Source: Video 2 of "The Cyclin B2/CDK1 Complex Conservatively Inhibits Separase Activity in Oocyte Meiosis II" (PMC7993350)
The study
The authors inject mRNA for a non-degradable cyclin B2 (first 50 amino acids, including the destruction box, removed) into ovulated metaphase II mouse oocytes (ICR strain), activate them without sperm using 10 mM strontium chloride in calcium-free CZB medium, and test what cyclin B2 does in the second meiotic division.

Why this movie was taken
It follows intracellular calcium during strontium treatment. From the file order and text, this should be an oocyte expressing non-degradable cyclin B2, with Movie 1 as the control; the file has no caption or label to confirm it. Green is the calcium dye Fluo-4 AM (488 nm excitation; brighter when calcium rises). The cyclin B2 may carry a Venus tag, which could add some steady green signal; the paper does not say which construct was used here. One oocyte, single panel, confocal time-lapse. Images were collected twice per minute; no clock or scale bar is visible in the frames supplied, and some movie frames are repeats.

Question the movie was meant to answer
How does intracellular calcium behave over time in this oocyte during strontium treatment?

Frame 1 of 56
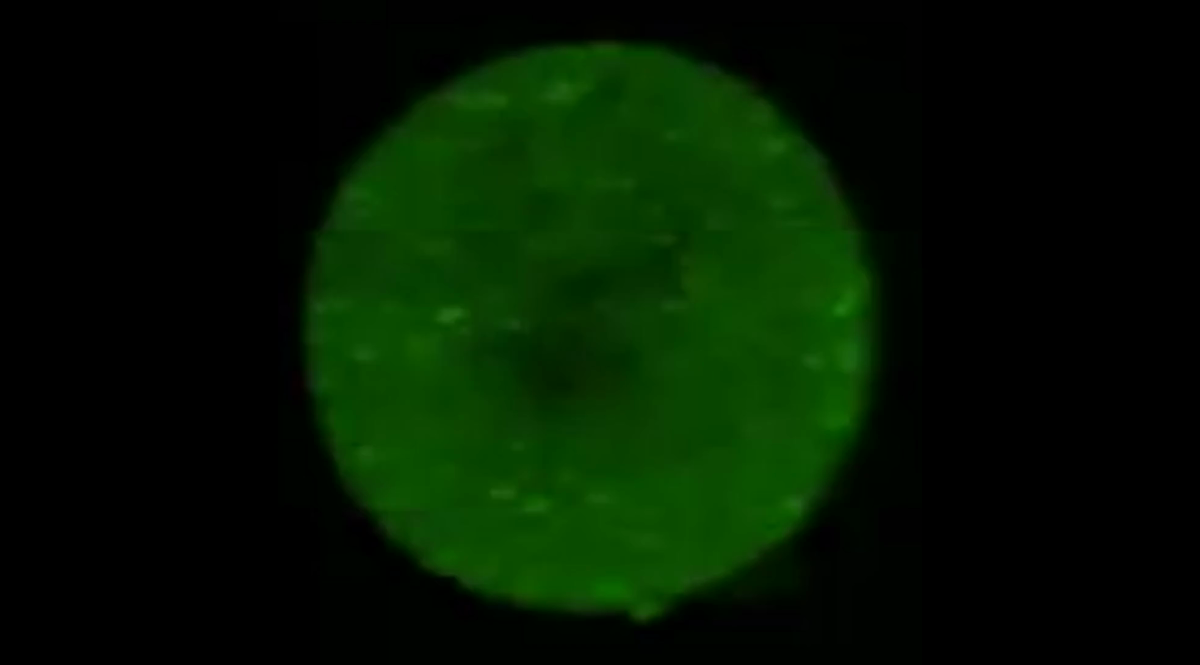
This mouse oocyte is probably resting between calcium releases. Fluo-4 gives a dim, fairly even signal through the cytoplasm, with no wavefront or bright flash, though a single frame cannot fix the baseline, and a Venus tag might add to it.

An ovulated oocyte waits in metaphase II because CDK1–cyclin B stays active while Emi2 holds back the APC/C. At fertilization, sperm PLCζ generates IP3, and the endoplasmic reticulum releases calcium through IP3 receptors in repeated spikes. Through CaMKII, these spikes trigger Emi2 destruction, freeing the APC/C to degrade cyclin B and end meiosis. Strontium replaces the sperm: it enters through plasma membrane channels and sensitizes IP3 receptors, so the stores release calcium repeatedly even in calcium-free medium. Fluo-4 can also bind strontium, so its brightness is not purely calcium.

This cell presumably carries cyclin B2 that the APC/C cannot destroy. The movie tests whether the calcium signal still fires, which would place any failure to exit meiosis downstream of it.

The bright puncta, many near the cortex, are probably dye trapped in vesicles or other organelles rather than local calcium release. The dimmer centre may be an organelle-rich, dye-poor region or signal lost with depth. The spindle cannot be identified here.

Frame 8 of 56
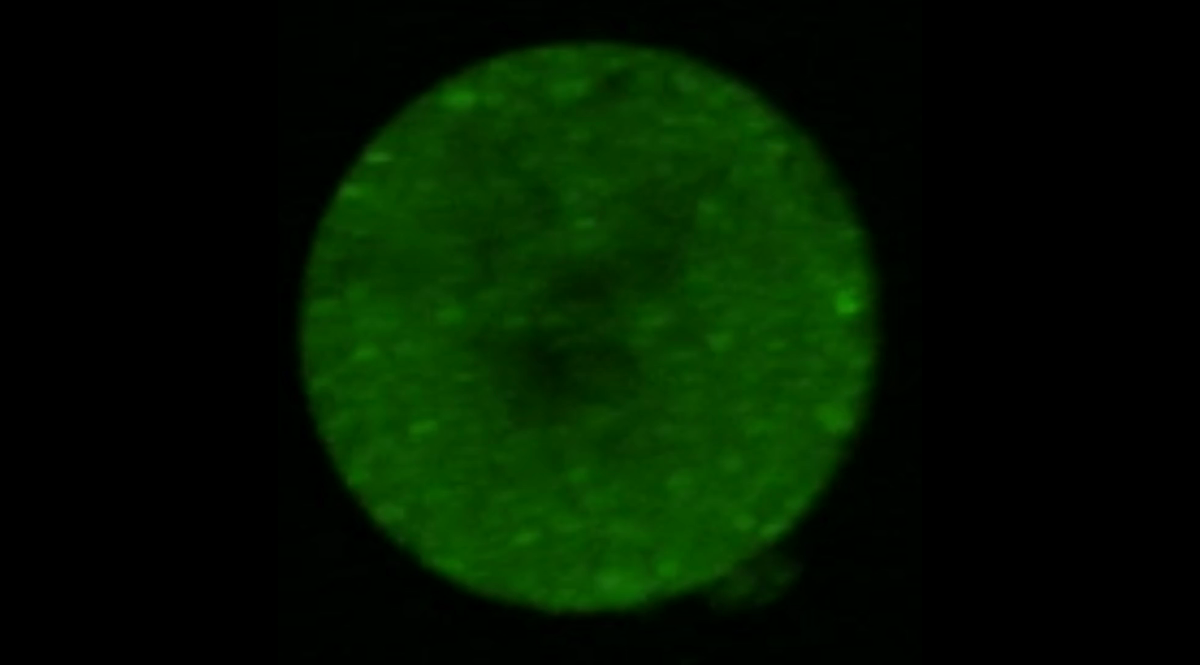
The oocyte has not fired a calcium release in this stretch: Fluo-4 stays low and about equally bright throughout the cytoplasm, with no wave or whole-cell rise. The finer granularity that appears near the end comes with a sudden change in image sharpness, not a rise in overall signal, so I do not read it as local calcium release.

Strontium may still be entering and sensitizing the IP3 receptors, with too few opening together for release to become self-reinforcing. In other work, mouse eggs in strontium often wait minutes before the first rise and between rises, so this quiet does not yet suggest that stable cyclin B2 blocks signalling.

Several puncta, including a bright one at the cortex, keep their positions, which supports dye held in organelles over brief calcium puffs. A faint body just outside the oocyte, now clearer, could be the first polar body, already shed in meiosis I, or debris.

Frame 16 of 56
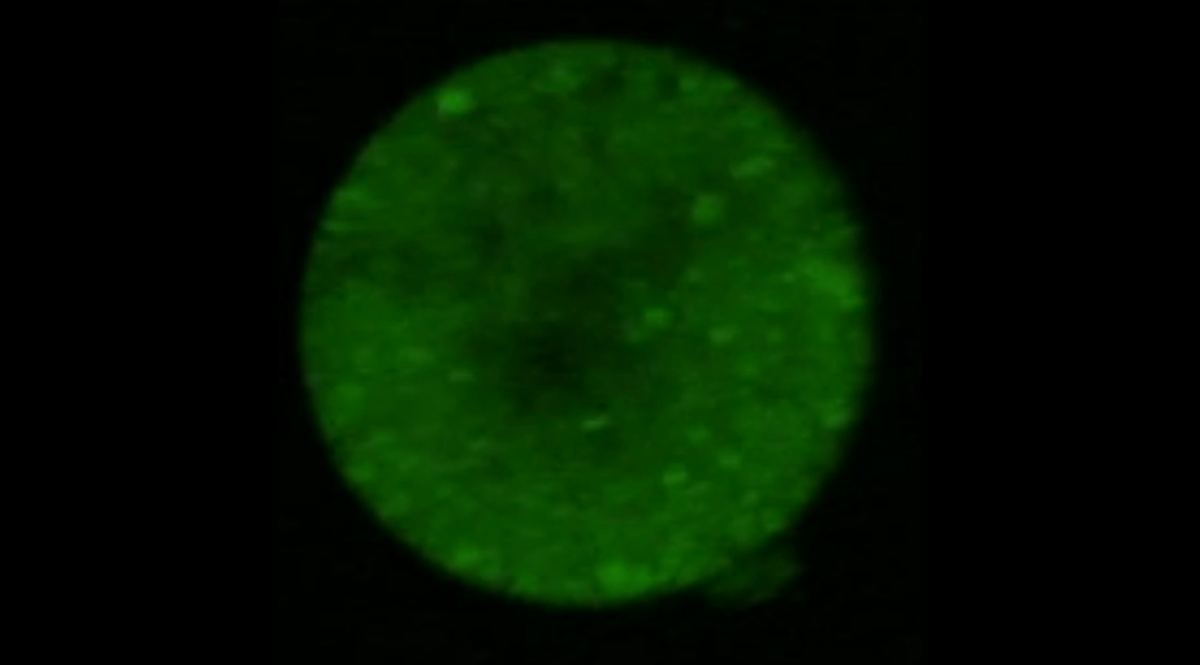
The oocyte still has not fired: Fluo-4 stays at its earlier level across the cytoplasm, with no wave spreading from any side and no whole-cell rise. Store release therefore seems to remain below the point where calcium leaving some IP3 receptors recruits the rest. In other work, strontium-induced rises in mouse eggs usually last a minute or more, so sampling every 30 seconds should not miss a full one.

What does change is the population of puncta. The bright cortical spot fades into a broader, dimmer patch, while others become distinct near the dye-poor centre, so my earlier statement that puncta hold their positions applies only to some of them. These are probably dye-loaded organelles drifting through a thin optical section, or a slight focus shift. Local calcium release is less likely, because the cytoplasm around them does not brighten. The quiet still cannot separate a normal lag from an effect of stable cyclin B2.

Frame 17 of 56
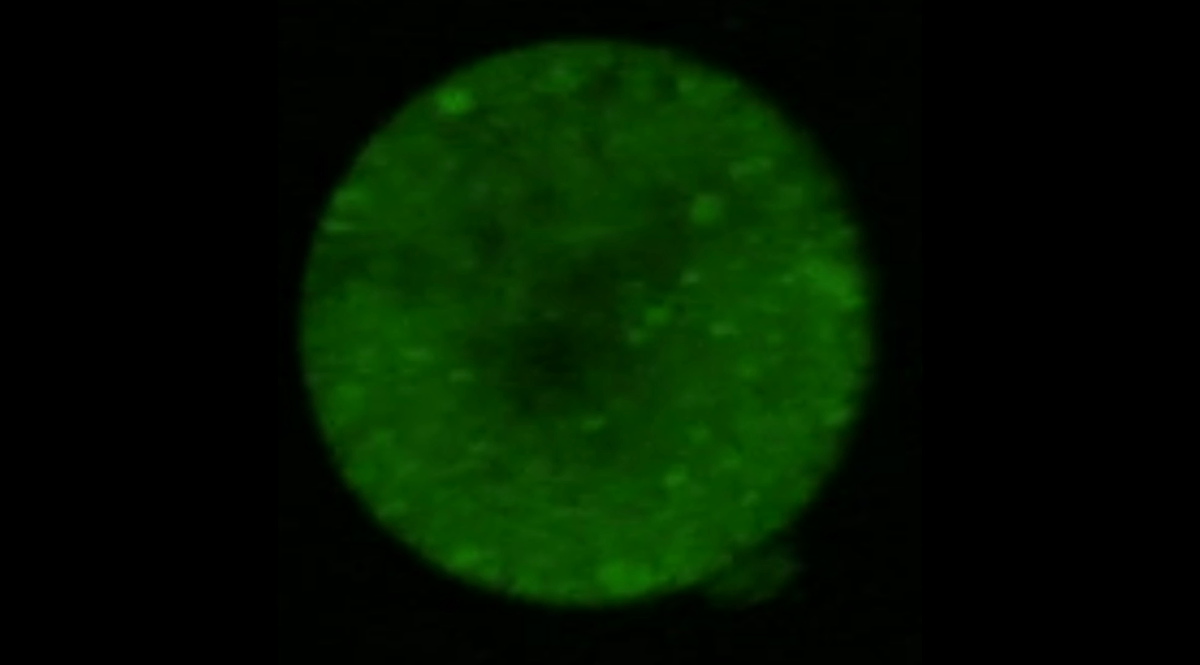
The oocyte remains quiet: Fluo-4 stays at its earlier level from cortex to centre, so the endoplasmic reticulum has not begun a cell-wide release. This is a single sampling step, probably about 30 seconds, so it adds little to the question of whether stable cyclin B2 delays or blocks the response.

Most puncta hold their places, while a few change brightness in opposite directions: one beside the dye-poor centre becomes more distinct as others nearer the cortex fade. A calcium rise would be expected to lift the surrounding cytoplasm too, and it does not. Small organelles moving slightly in depth, or scan noise, explain this mixed flicker better than local release through IP3 receptors. The cell outline is also unchanged, with no visible bulge or furrow that would suggest second polar body formation, although one optical section could miss an early one.

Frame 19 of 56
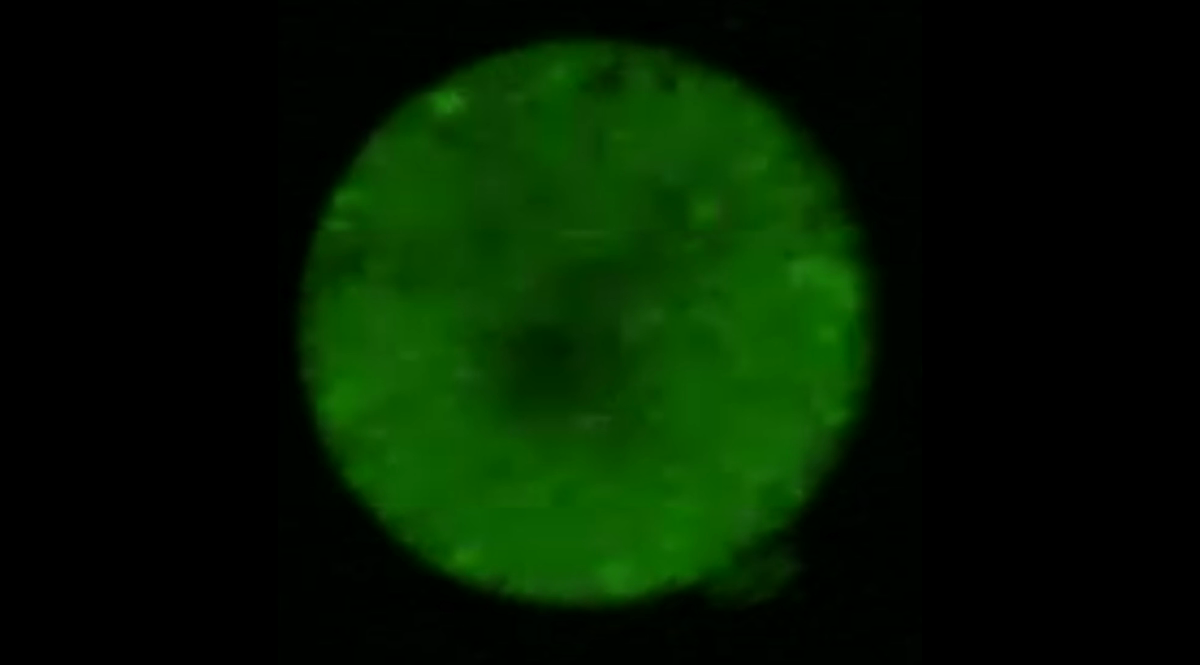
The oocyte fires its first calcium rise of the record. Fluo-4 jumps by about 23% within one sampling step, probably 30 seconds, and by nearly the same fraction in every sector from cortex to dye-poor centre. The faint body beside the oocyte does not brighten at all, so a change in laser power or image gain is excluded. The larger cortical puncta gain only about half as much as the cytosol around them, which fits calcium climbing around dye held in organelles. Some loss of small puncta is image smoothing, which does not raise the average signal.

Strontium has probably sensitized enough IP3 receptors for calcium leaving one to open its neighbours, so release became self-reinforcing and cell-wide. Strontium entry alone should give a slower climb, though bound strontium may add to the signal. No wavefront is visible; at this sampling rate a fast wave would be missed. The displayed rise is modest, perhaps because compartment-trapped dye or a Venus tag adds signal that does not respond. Stable cyclin B2, if this cell carries it, has not blocked release.

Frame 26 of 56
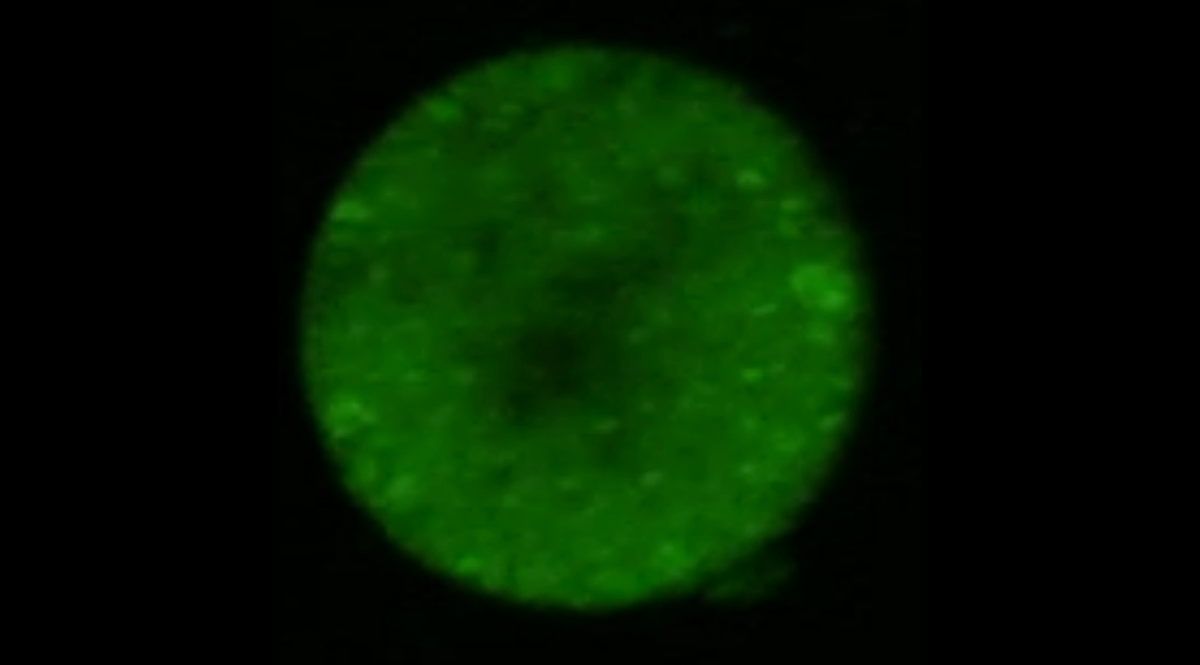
The oocyte holds its calcium high. Fluo-4 stays near its peak for most of this stretch and then eases slowly, so that at the end roughly three quarters of the rise remains. With repeated frames discounted, the plateau has lasted about two and a half minutes. The signal is still high after fine granularity returns, so image smoothing did not create it.

IP3 receptors are probably still releasing calcium, nearly balanced by SERCA returning it to the endoplasmic reticulum and by plasma membrane pumps exporting it; the slow sag suggests that removal is beginning to win. In other work, the calcium rises of activating mouse oocytes generally last about two minutes (PMC7429721), so this duration is what a normal release would give. The modest displayed height does not by itself show a weak release, because trapped dye or a Venus tag would dilute the change.

One cortical patch becomes more compact and brighter while another cortical spot fades, against a cytosol that changes evenly. Dye-loaded organelles moving through the optical section remain likelier than local release. So far, stable cyclin B2 has not prevented a sustained cell-wide calcium rise.

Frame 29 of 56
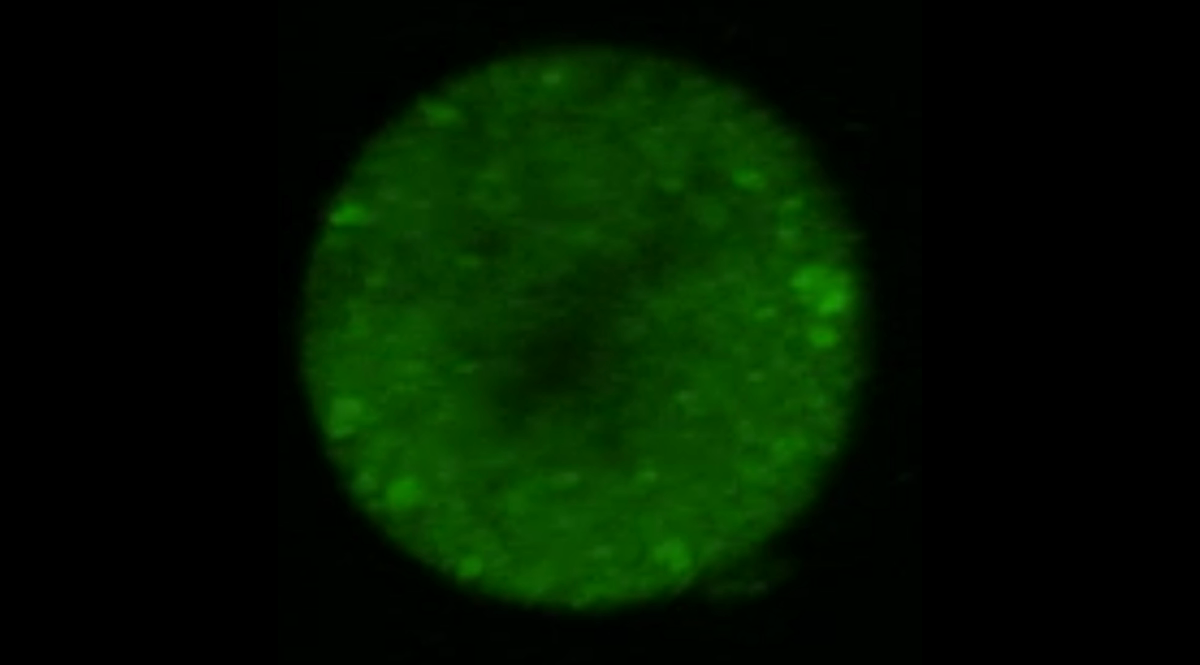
The oocyte ends its first calcium rise. Fluo-4 drops through the whole cytoplasm in two quick steps, about half-way by the middle of the interval and almost to the resting level by its end, probably within a minute or so. The large cortical patch and some other puncta hold their brightness as the cytosol dims, so bleaching or a loss of overall image brightness explains the drop poorly. A slow focus drift is also under way, but it is gradual and cannot produce so steep a fall. From onset to return the rise lasted about three minutes.

Probably the IP3 receptors have closed, as high cytosolic calcium favours, while SERCA returns calcium to the endoplasmic reticulum and plasma membrane pumps export some. The sharp end after a long plateau is the shape expected of a store release that terminates, and not of strontium simply accumulating in the cell. The puncta that stay bright are probably dye-loaded organelles. A second rise would show that the stores refill and that stable cyclin B2 leaves the oscillator working.

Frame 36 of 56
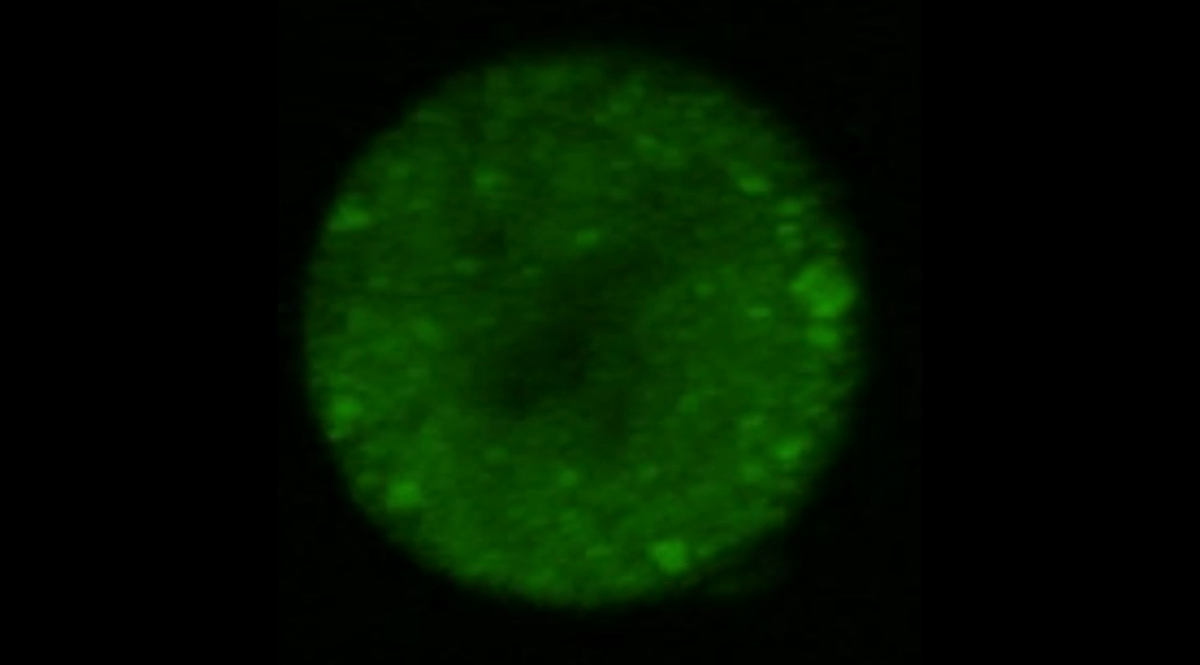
The oocyte rests between releases. Fluo-4 stays low through the cytoplasm and drifts down by a further 6% or so, with no wave or second whole-cell rise. With repeats discounted this covers only two to three minutes. SERCA is probably refilling the endoplasmic reticulum while the IP3 receptors recover. In other work on activating mouse oocytes, resting intervals average ten to twenty minutes (PMC7429721), so this pause does not show that stable cyclin B2 suppresses release.

Part of the slow dimming probably comes from focus drift: the oocyte's edge softens and the faint neighbouring body keeps fading, as they would if the optical section were leaving the cell's equator.

The puncta change independently: a two-lobed cortical patch becomes more nearly one body, some cortical spots fade, and new spots sharpen near the cortex and the dye-poor centre. The cytosol around them stays flat, so dye-loaded organelles moving through the section fit best, and a shared uptake of calcium, which should brighten many together, fits less well. The dye-poor centre persists, and no furrow or second polar body is visible in this section.

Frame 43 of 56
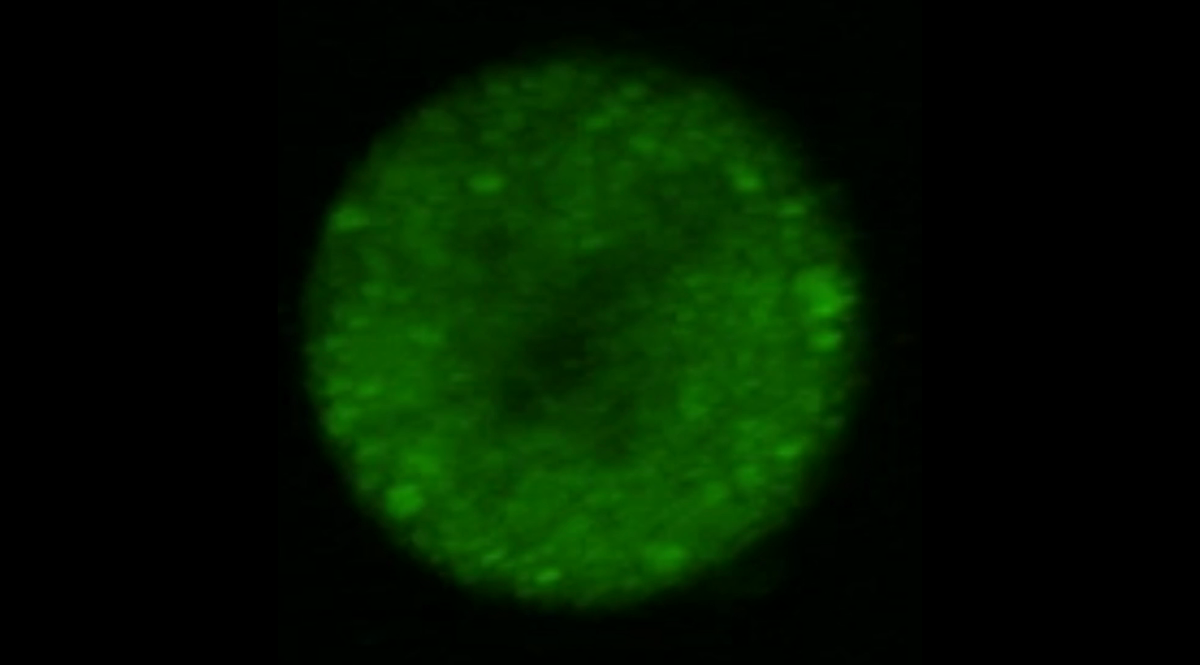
The oocyte fires a second calcium rise. Fluo-4 stays low and flat for most of the interval, then jumps by about 19% in a single step, through the whole cytoplasm and by nearly the same fraction in the dye-poor centre, the zone around it and the outer cytoplasm. The larger cortical bodies gain only about half as much, and the faint neighbouring body, though now almost out of focus, does not change, so an overall increase in image brightness does not fit. Sharpness also changes here, but similar changes earlier came without any brightening.

The abrupt upturn suggests that the endoplasmic reticulum had refilled and the IP3 receptors had recovered, so strontium could again push them into mutually reinforcing release. Steady strontium entry should instead give a gradual climb. No wavefront is caught at this sampling. Onset comes roughly eight minutes after the first, if each distinct image is 30 seconds apart.

A second rise of similar size and the same sudden onset argues against stable cyclin B2 silencing the oscillator; a fall would complete the cycle. No furrow or second polar body is visible.

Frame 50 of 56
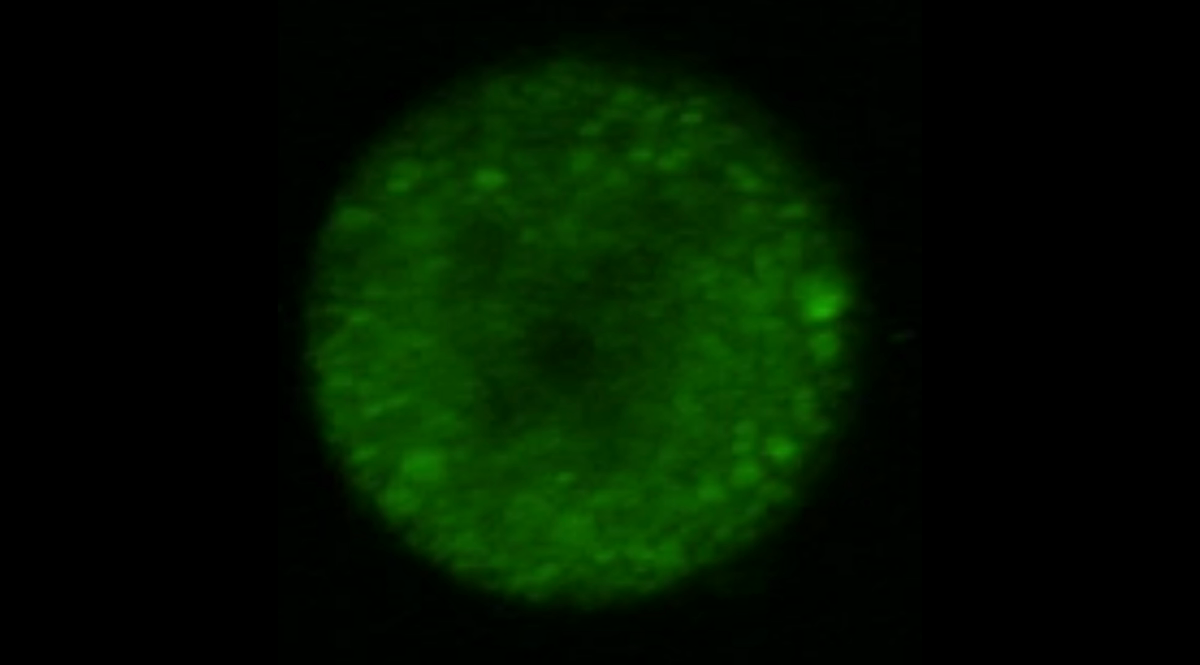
The oocyte completes its second calcium cycle. Fluo-4 holds close to its peak for most of the interval, about two and a half minutes with repeats discounted, then drops by about a tenth in a single step at the end, back near the resting level in the outer cytoplasm and the centre alike. The largest cortical patch stays bright and becomes more compact, which argues against bleaching or a general loss of image brightness, although several smaller cortical bodies dim along with the cytosol.

Probably the IP3 receptors have closed while SERCA refills the endoplasmic reticulum and plasma membrane pumps export the rest. Steady strontium accumulation alone would not explain so sharp a fall.

The second rise repeats the first in its sudden onset, plateau of a few minutes and steep end, so the oocyte is releasing calcium repeatedly and stable cyclin B2, if present, has not silenced the oscillator. The sharper granularity that accompanies the drop also recurs when calcium is steady, so it does not account for it. How large the rises are in calcium terms cannot be read from this display, and this cell alone cannot show whether the cyclin weakens them. No furrow or second polar body is visible.

